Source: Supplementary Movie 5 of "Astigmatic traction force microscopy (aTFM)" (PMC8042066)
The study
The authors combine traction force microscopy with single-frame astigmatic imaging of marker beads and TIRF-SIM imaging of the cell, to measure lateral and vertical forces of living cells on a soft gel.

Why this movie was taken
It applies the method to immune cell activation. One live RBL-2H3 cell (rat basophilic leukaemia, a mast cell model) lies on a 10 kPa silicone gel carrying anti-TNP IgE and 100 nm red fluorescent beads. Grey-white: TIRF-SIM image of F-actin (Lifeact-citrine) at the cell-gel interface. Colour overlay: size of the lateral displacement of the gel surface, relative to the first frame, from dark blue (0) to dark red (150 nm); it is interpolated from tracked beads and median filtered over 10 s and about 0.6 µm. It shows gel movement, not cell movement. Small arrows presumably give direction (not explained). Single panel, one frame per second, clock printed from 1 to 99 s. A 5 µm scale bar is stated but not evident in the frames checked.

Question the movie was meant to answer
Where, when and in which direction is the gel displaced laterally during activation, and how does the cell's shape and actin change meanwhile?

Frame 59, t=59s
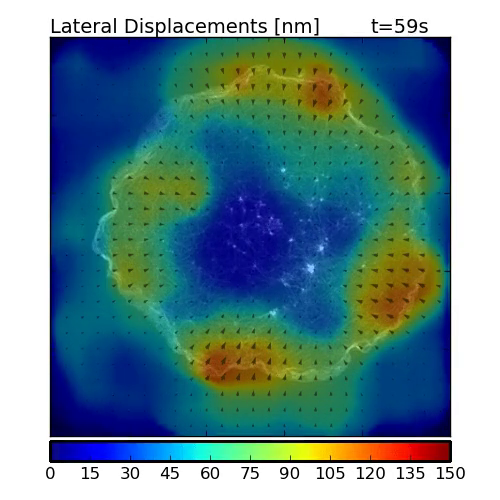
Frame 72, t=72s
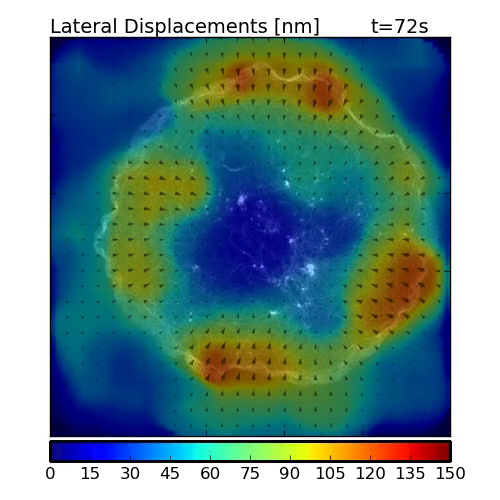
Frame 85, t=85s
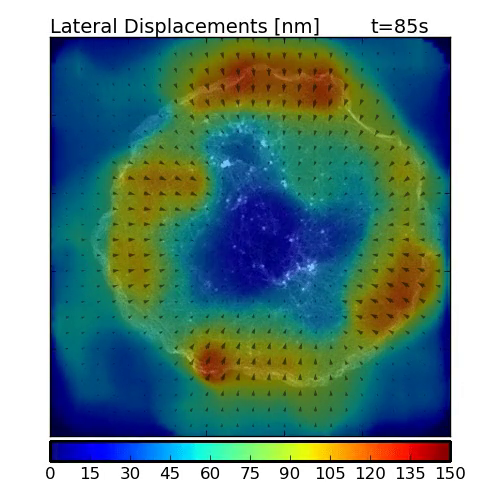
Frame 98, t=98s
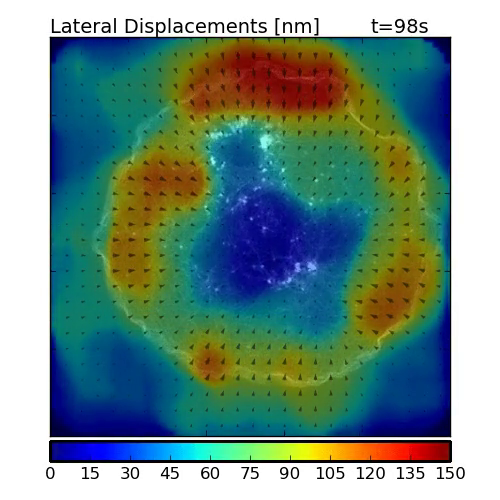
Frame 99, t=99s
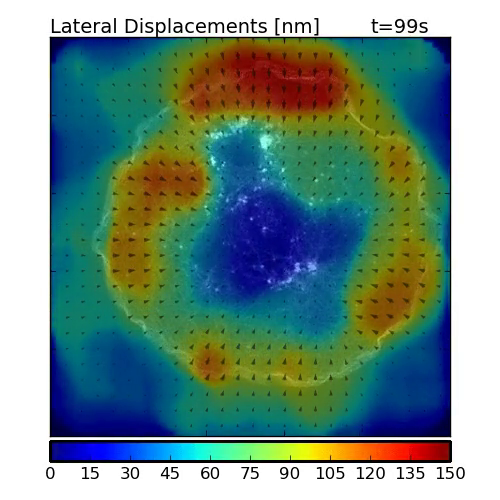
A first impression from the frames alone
An actin ring assembles around a cleared cortical patch and appears to trace a pre-existing bay of low gel displacement. Seen: Lifeact is nearly absent here at 70-71 s. An arc appears at 72-73 s, bands and puncta follow, and by 82-99 s bright foci encircle a dim patch. The displacement maps already show a poorly displaced bay in this sector from about 20-30 s, bounded by the loaded cleft and upper lobes. The later ring of foci runs close to the border of that bay. Established: activated RBL cells reassemble actin around cleared areas, and stimulated mast cells make cortical actin waves. Inference: a low-tension or low-adhesion cortical domain may exist first, and the actin front may then nucleate at its border. If so, mechanics would position the pattern, even though the ring adds no obvious pull. The map is interpolated, median filtered and overlaid on the actin, so the match could be partly coincidence or an overlay effect.

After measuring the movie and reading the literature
Actin ring forms around an emptied cortex patch
In one event in the one activating mast-type cell shown, a small patch of cortex loses its actin and is then ringed by bright actin spots within about 10 to 15 seconds; whether an earlier low-pull zone of the gel set the ring's place is not supported, because the match before the ring forms is no better than chance placement by most measures.

No cause can be tested here: there are no raw bead tracks, no membrane or nucleator label, and one ring in one cell (Movies 5-8 are the same recording).

A mast-type cell spreading on an IgE-coated gel loses much of its cortical actin and later builds bright patches. The first reader saw one emptied patch become ringed by actin and proposed that a quiet zone of the gel, already present, positioned the ring.

The actin event is real. With the colour map separated out, the patch centre falls from 21 to 5 units between 10 and 70 s, more than the rest of the cell (median 34 to 25). A thin arc is clear at 72-74 s. At about 80 s new foci appear outside it and settle into a ring of about 2.6 um radius by 88-99 s (scale estimated). Movie 6 shows the same without overlay, and Fig. 3a,b shows the finished ring.

The quiet zone is also present in the map: a finger of about 42-46 nm between more displaced lobes from about 30 s. Tracing is what fails. Before the ring forms, 12-26% of random placements give equally even displacement, hole and ring differ by only 1.5-4.3 nm, and ring and contour radii agree weakly by angle (r=0.38, gap about 0.7 um). Against this reading, the ring's true orientation is among the better ones (3rd-16th of 72), and a mean-scaled test gives p near 0.09 in two windows. A loose relation therefore remains possible, about 12%. Bright foci already favoured the weakly displaced centre, and at 0.3 beads per square micrometre a few beads define the finger.

The striking visual match belongs to the end: at 95-99 s contrast is 14.6 nm (p=0.06) and the true orientation is best, though the spread test still fails (p=0.27). Part of it comes from a drop of about 6 nm under the upper rim at 80-81 s, as foci appear. That could be local relaxation, but displacement rises at upper left, larger steps occur elsewhere, and the authors give 9 nm uncertainty when cell light bleeds into the bead channel.

The simplest account is the known one. The same group described cortical openings, actin patterns around actin-free zones and granule markers within the ring of patterns in RBL cells (PMC6405992). The source paper mentions increasing bright patterns and shows this ring without comment. What is new is descriptive: one fast ring filmed with a displacement map. Clearing and membrane lift-off cannot be separated here.

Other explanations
(1) A pre-existing mechanical domain positions the ring (first reader), 1 event: about 12%. For: the bay precedes the ring by about 40 s; early orientation ranks 3-16 of 72; scaled-spread p about 0.09 in two windows. Against: unscaled p 0.12-0.26, r=0.38, contrast 1.5-4.3 nm, few beads.
(2) Reverse order, ring formation relaxing the gel locally, 1 step: about 10%. For: a 6 nm drop under the upper rim at 80-81 s as foci appear (3 SD at 78-80 s in those sectors), and the best match only afterwards. Against: displacement at upper left rises while foci appear there; larger steps occur elsewhere (frames 54-56, 89-91); below the authors' 9 nm lateral uncertainty.
(3) Lifeact bleed-through or bead-fit noise causing the 80 s step: about 35%, untested. For: one 488 nm laser excites both dyes, and the paper gives 9 nm instead of 4 nm lateral uncertainty with bleed-through. It cannot create the actin ring.
(4) The membrane patch lifts off the gel, giving a dark TIRF hole: about 20%, untested. Against: gradual darkening; in the earlier paper confocal stacks kept the membrane at the base while the centre lost actin. Movie 6 gives gel height, not membrane height.
(5) Overlay or compression artefact for the ring: under 2%.
(2)-(4) address separate sub-questions and can overlap.

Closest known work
Nearest: PMC6405992 (opened; Colin-York 2019, same group, RBL, IgE surface, Lifeact-citrine TIRF-SIM). Same: bright actin patterns, local and central actin clearing, reassembly around an actin-free zone, a stable circular opening of about 1 um where Annexin V accumulates, Annexin-rich areas within a ring of actin patterns, a myosin-II ring around patterns; F-actin dynamics qualitatively unchanged on 10 and 100 kPa gels. Left as new here: one 5 um wide ring built within 10-15 s after local clearing, filmed with a displacement map; a descriptive detail in 1 cell.
PMC5762918 (opened; traveling waves in immune cells). Same: a patch becoming an expanding ring profile; a note that a localized clamping adhesion diverted a wave, the nearest support for mechanical positioning. Differs: rhythmic, about 1 um/s, no traction map in the passages read.
PMC3206032 (opened; adhesive ventral F-actin waves, U2OS and other cells): waves precede closer membrane contact.
Not opened, search results only: PMC11378572, PMC4370635, PMC7140849, PMC8666840.

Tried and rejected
Overlay artefact: rejected. Duplicate frames: none. Bleaching as sole cause of the hole: rejected. Ring as an iso-displacement contour before it forms: not supported, with the contrary rotation ranks given above. The ring mask (all newly bright pixels within 60 px, 4041 px) includes some puncta below the ring, and the in-place rotations are correlated with one another, so neither test is sharp. Every dark patch as a comparison ring: uninformative, since printed arrows create many small minima; the target annulus (85 against 16-48) stands out. Step at frame 81 as unique: rejected. Stress at the ring from Movies 7/8: computed, not used, mapping approximate; the mapped shear rose at the ring centre from 0.08 to 0.23 of scale between 80 and 99 s, which, if the mapping were right, would go against 'no added pull' and against a relaxation. Vertical height at the ring in Movie 6: perspective view, not quantified.

